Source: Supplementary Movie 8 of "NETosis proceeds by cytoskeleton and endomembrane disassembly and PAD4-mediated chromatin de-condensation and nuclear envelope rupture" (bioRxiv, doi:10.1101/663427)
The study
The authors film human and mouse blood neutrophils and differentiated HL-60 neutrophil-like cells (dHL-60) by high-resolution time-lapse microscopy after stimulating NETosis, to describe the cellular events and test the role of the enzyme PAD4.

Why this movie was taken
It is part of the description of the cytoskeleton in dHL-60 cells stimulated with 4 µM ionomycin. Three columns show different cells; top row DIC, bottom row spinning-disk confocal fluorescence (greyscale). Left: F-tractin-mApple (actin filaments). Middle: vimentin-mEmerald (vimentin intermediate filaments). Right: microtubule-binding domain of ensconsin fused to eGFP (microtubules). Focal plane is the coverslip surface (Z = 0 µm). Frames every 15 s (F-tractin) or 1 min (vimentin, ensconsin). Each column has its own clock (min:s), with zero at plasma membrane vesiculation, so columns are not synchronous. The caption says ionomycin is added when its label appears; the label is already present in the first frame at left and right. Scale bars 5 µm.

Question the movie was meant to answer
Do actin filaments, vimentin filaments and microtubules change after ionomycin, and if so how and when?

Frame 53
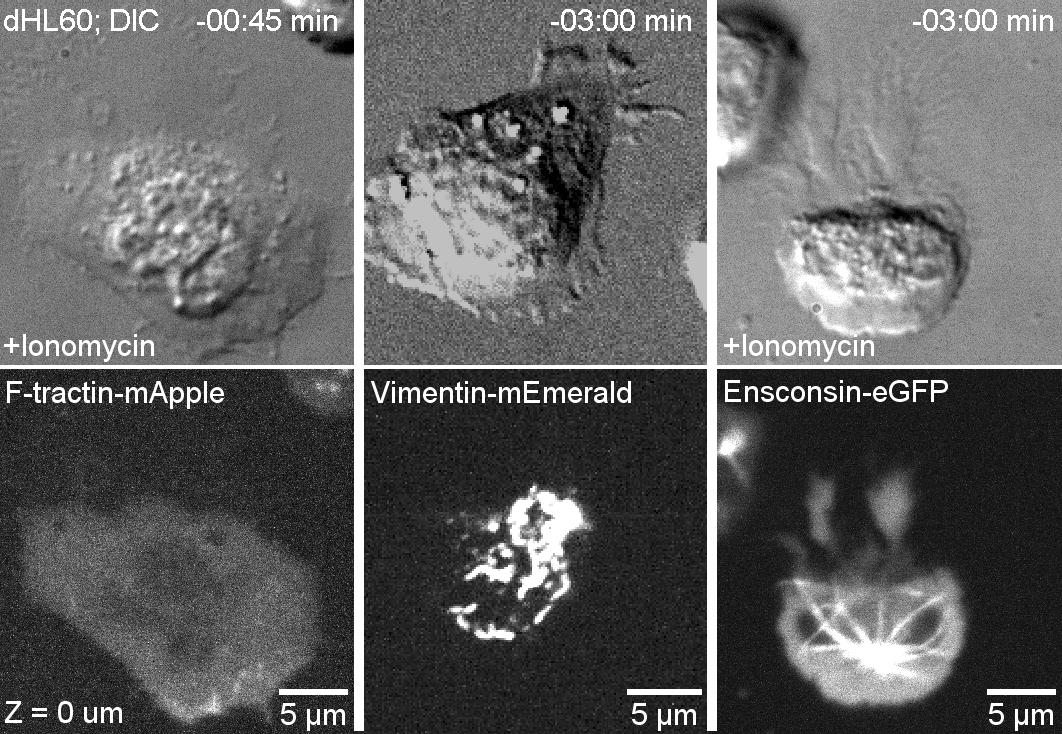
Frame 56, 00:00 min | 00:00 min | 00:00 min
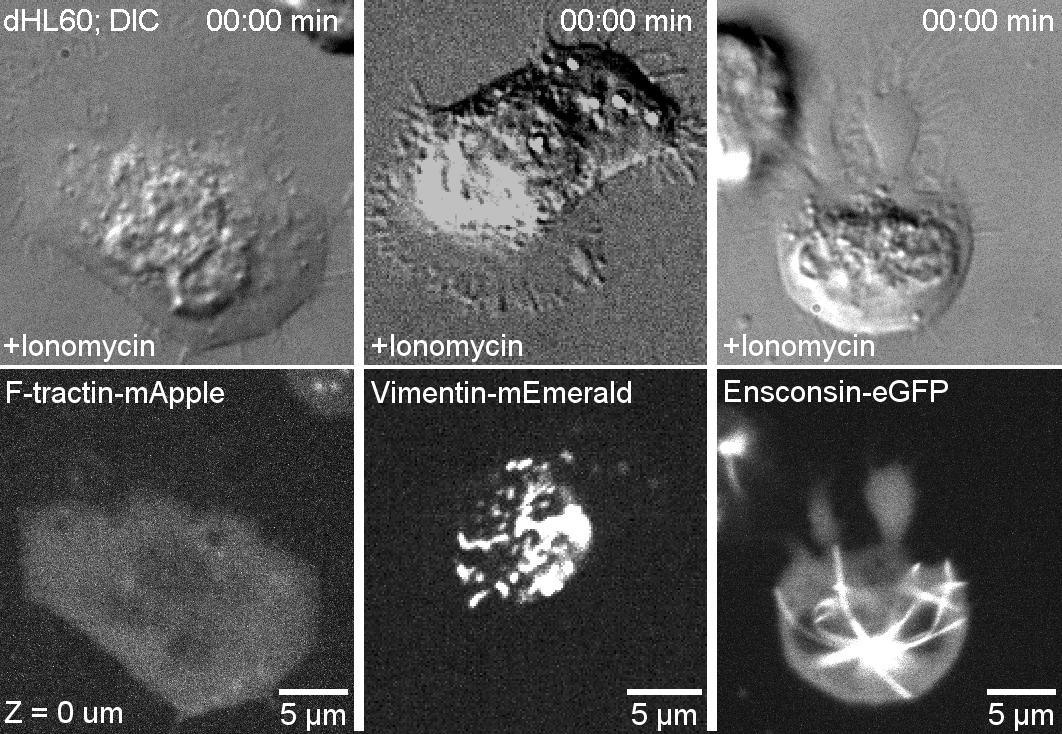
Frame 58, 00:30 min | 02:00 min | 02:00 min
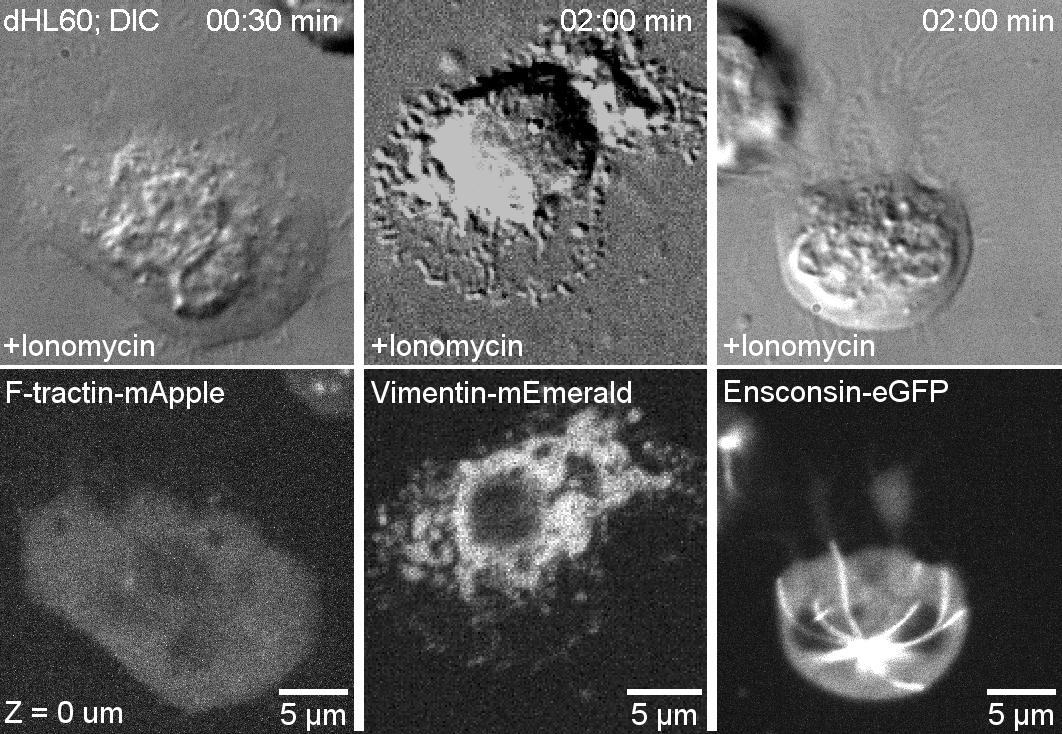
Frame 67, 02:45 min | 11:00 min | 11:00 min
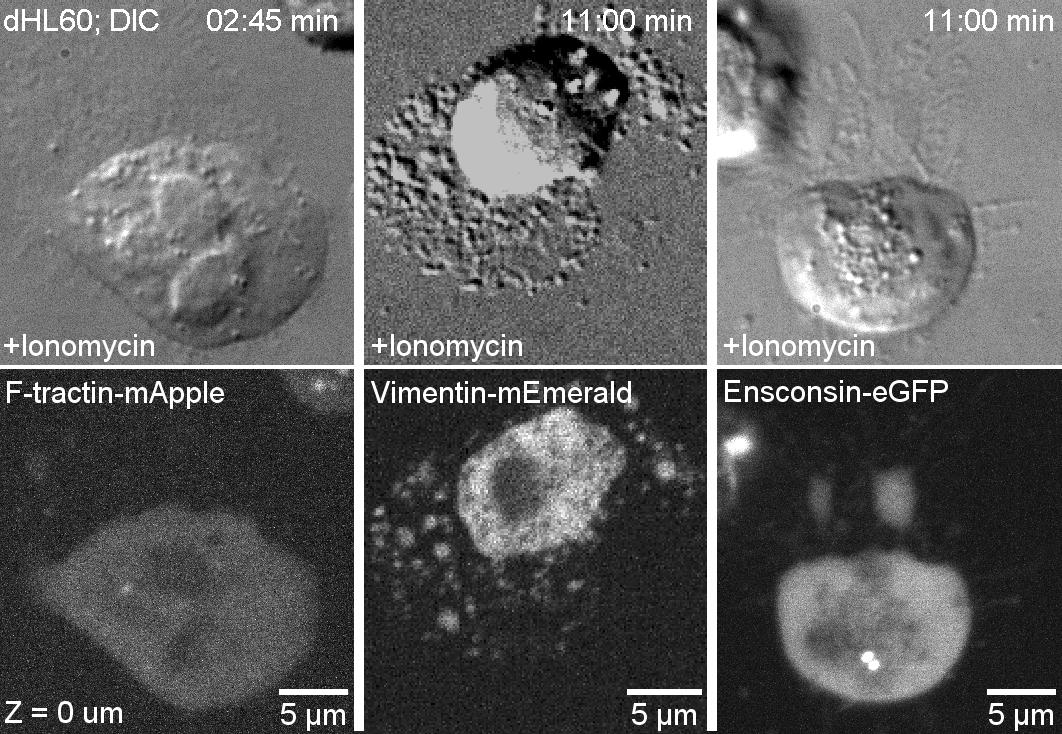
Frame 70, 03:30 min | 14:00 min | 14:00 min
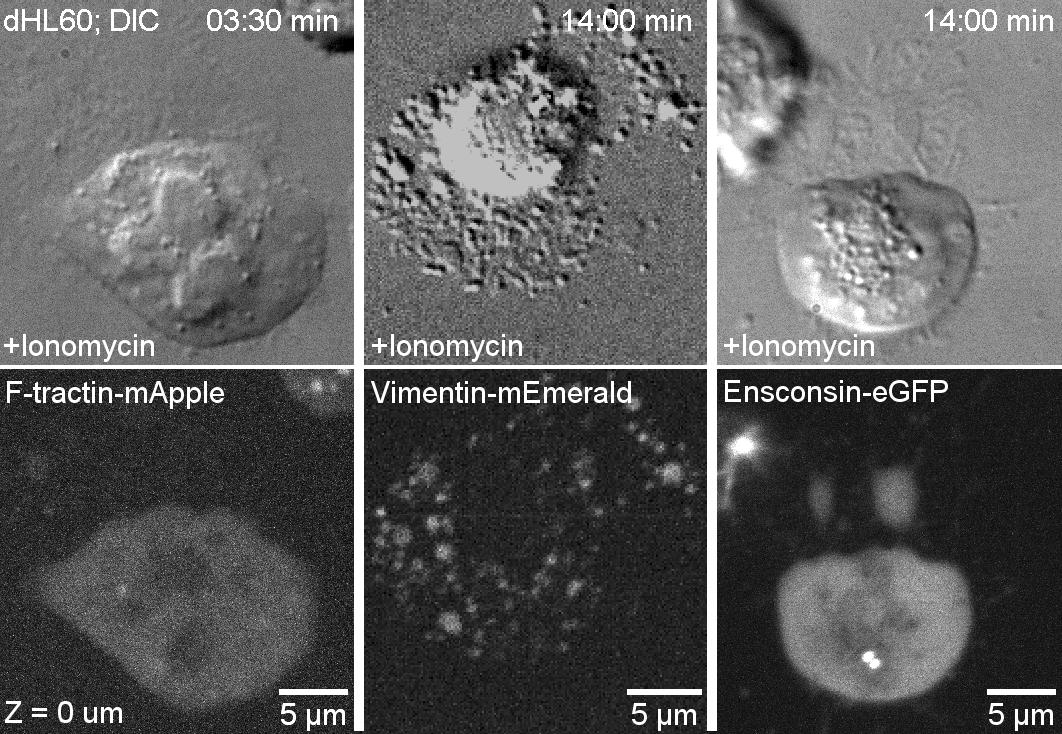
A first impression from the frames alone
Two presumed nuclear lobes admit ensconsin at different times while the body keeps its haze. Seen: both pockets are dark at 06:00. One has largely filled by 08:00, while the other stays darker through about 12:00 and is barely distinguishable at 14:00. Body haze and outline persist, so there is no sign of gross leakage. Inference: the nuclear envelope may lose its barrier locally, one lobe first, before the plasma membrane opens. Lobes linked by thin bridges might equilibrate slowly. Alternatively the lobes round up or lift out of the focal plane one at a time.

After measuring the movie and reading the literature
One nuclear lobe fills before the other
In one dying neutrophil-like cell, the dark areas marking two nuclear lobes fill with a fluorescent protein about three minutes apart, probably because the nuclear barrier leaks unevenly, although movement of the lobes out of focus has not been ruled out.

The decisive test, a Z-stack with DNA, an envelope marker and a cytosolic reporter, does not exist for this cell, and the result rests on 1 cell.

The cell expresses a microtubule-binding probe carrying three GFPs, about 100 kDa by inference and so normally kept out of the nucleus. When the microtubules are gone, at 5 min, released probe fills the cytosol and outlines two dark pockets that match the nuclear lobes seen in DIC.

The first reader's observation holds. The right pocket rises from 0.24 of cytosol at 6 min to 0.61 at 8 and 0.95 at 10 min. The left is 0.24 at 8 min, 0.46 at 10 and 0.90 at 14 min. Fitted midpoints are 8.25 and 11.46 min. Cell signal falls 20%, a detached fragment 19%, so the decline looks like bleaching rather than leakage; the outline is constant.

Do lobes admit probe, or leave the focal plane? For entry: a simulated rising ellipsoid shrinks to 0.24-0.78 of its area at half contrast, whereas the right pocket did not shrink. The paper shows nuclear proteins leaking out after decondensation and before rupture, and in one taxol-treated cell of Movie 12 tubulin rises from 0.52-0.56 to 0.80-0.82 of cytosol in a visible nucleus.

Against entry: in Movie 18 the nucleus leaves Z=0 over these minutes. Here both pockets drift inward, about 0.5 um right and 1 um left; the left shrinks after 12 min and DIC structure re-enters it. The right ends at 1.09-1.12 of cytosol, as bare cytosol would, while Movie 12 plateaus near 0.8 and falls back to 0.67-0.71. I therefore hold entry at 60% and an unequal leak as the cause of the lag at 45%.

The lag is not explained by later decondensation on the left, since DIC texture was lost from both pockets at about the same time. That the leak is slow and the lobes poorly connected is an order-of-magnitude inference, and one leak with slow spread cannot be told from two.

Local, multiple envelope rupture is already in the source and in Neubert and colleagues. Figure 3D stops this cell at 5 min. What is left as new is one lag between two lobes: a new case of a known kind.

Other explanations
1. Lobes round up or lift out of Z=0 one at a time (about 35%). For: in Movie 18 (one cell) DNA area at Z=0 falls 2947 to 1276 px from 5 to 17 min while at +3 um it stays about 3650-3940; inward drift of both pockets, the DIC change on the left and the right end value above 1. Against: this cell does not round up; a simulated rising ellipsoid shrinks to 0.24-0.78 of its half-depth area at half contrast, while the right pocket went to 1.3. The simulation did not cover flat-bottomed lobes or optical sections above 1.8 um. The left's late shrinkage (6.7 to 2.6 um2, 12-14 min) fits movement.
2. One leak in the right lobe, then slow spread through a chromatin-filled bridge: cannot be separated from two independent leaks. The left's outer edge brightens early, mildly against, but its inward drift gives the same picture.
3. Pockets are vacuoles (about 3%): they match the DIC lobes.
4. Bleaching, whole-frame drift, scaling or repeats (under 2%): the sides change relative to each other within frames.
5. Proteolysis yields smaller probe fragments that pass intact pores: untested; would not by itself make lobes differ.

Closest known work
Nearest: source preprint 10.1101/663427 (opened in part). Same: nuclear permeabilisation before rupture. Differs: reporter leaving, one compact nucleus at +3 um, lobes not compared. Its PNAS version PMC7132277 could not be opened.
PMC6138659, Neubert 2018 (opened by keyword): lamin B1 surrounds each lobule and tears at one, often several, sites near the start of chromatin expansion. Same: local, uneven envelope failure. Differs: fixed cells, PMA, no permeability or lobe timing.
PMC11384698, calpain-1 (opened by keyword): nesprin-1 and lamin B receptor loss with lobe rounding under calcium ionophore. Differs: no soluble reporter or lobe comparison.
PMC7502743 (opened): on actin, no lobe passage. PMC8899566 and PMC10216430: abstracts only.
Left as new: only the roughly 3 min lag between two lobes of one nucleus; not found in 7 searches of open papers.

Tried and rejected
First pocket-minimum search and first area segmentation caught background outside the cell and were discarded. First Movie 12 ROI touched the microtubule bundle (0.54 to 1.19) and was replaced by a central one. F-tractin and vimentin cells of Movie 8 do not test lobe timing: weak exclusion; one hole with all signal lost at the end. Movie 14 dyes report plasma-membrane entry. Late decondensation of the left lobe as the cause of its lag: not supported, its texture was lost as early as the right's.

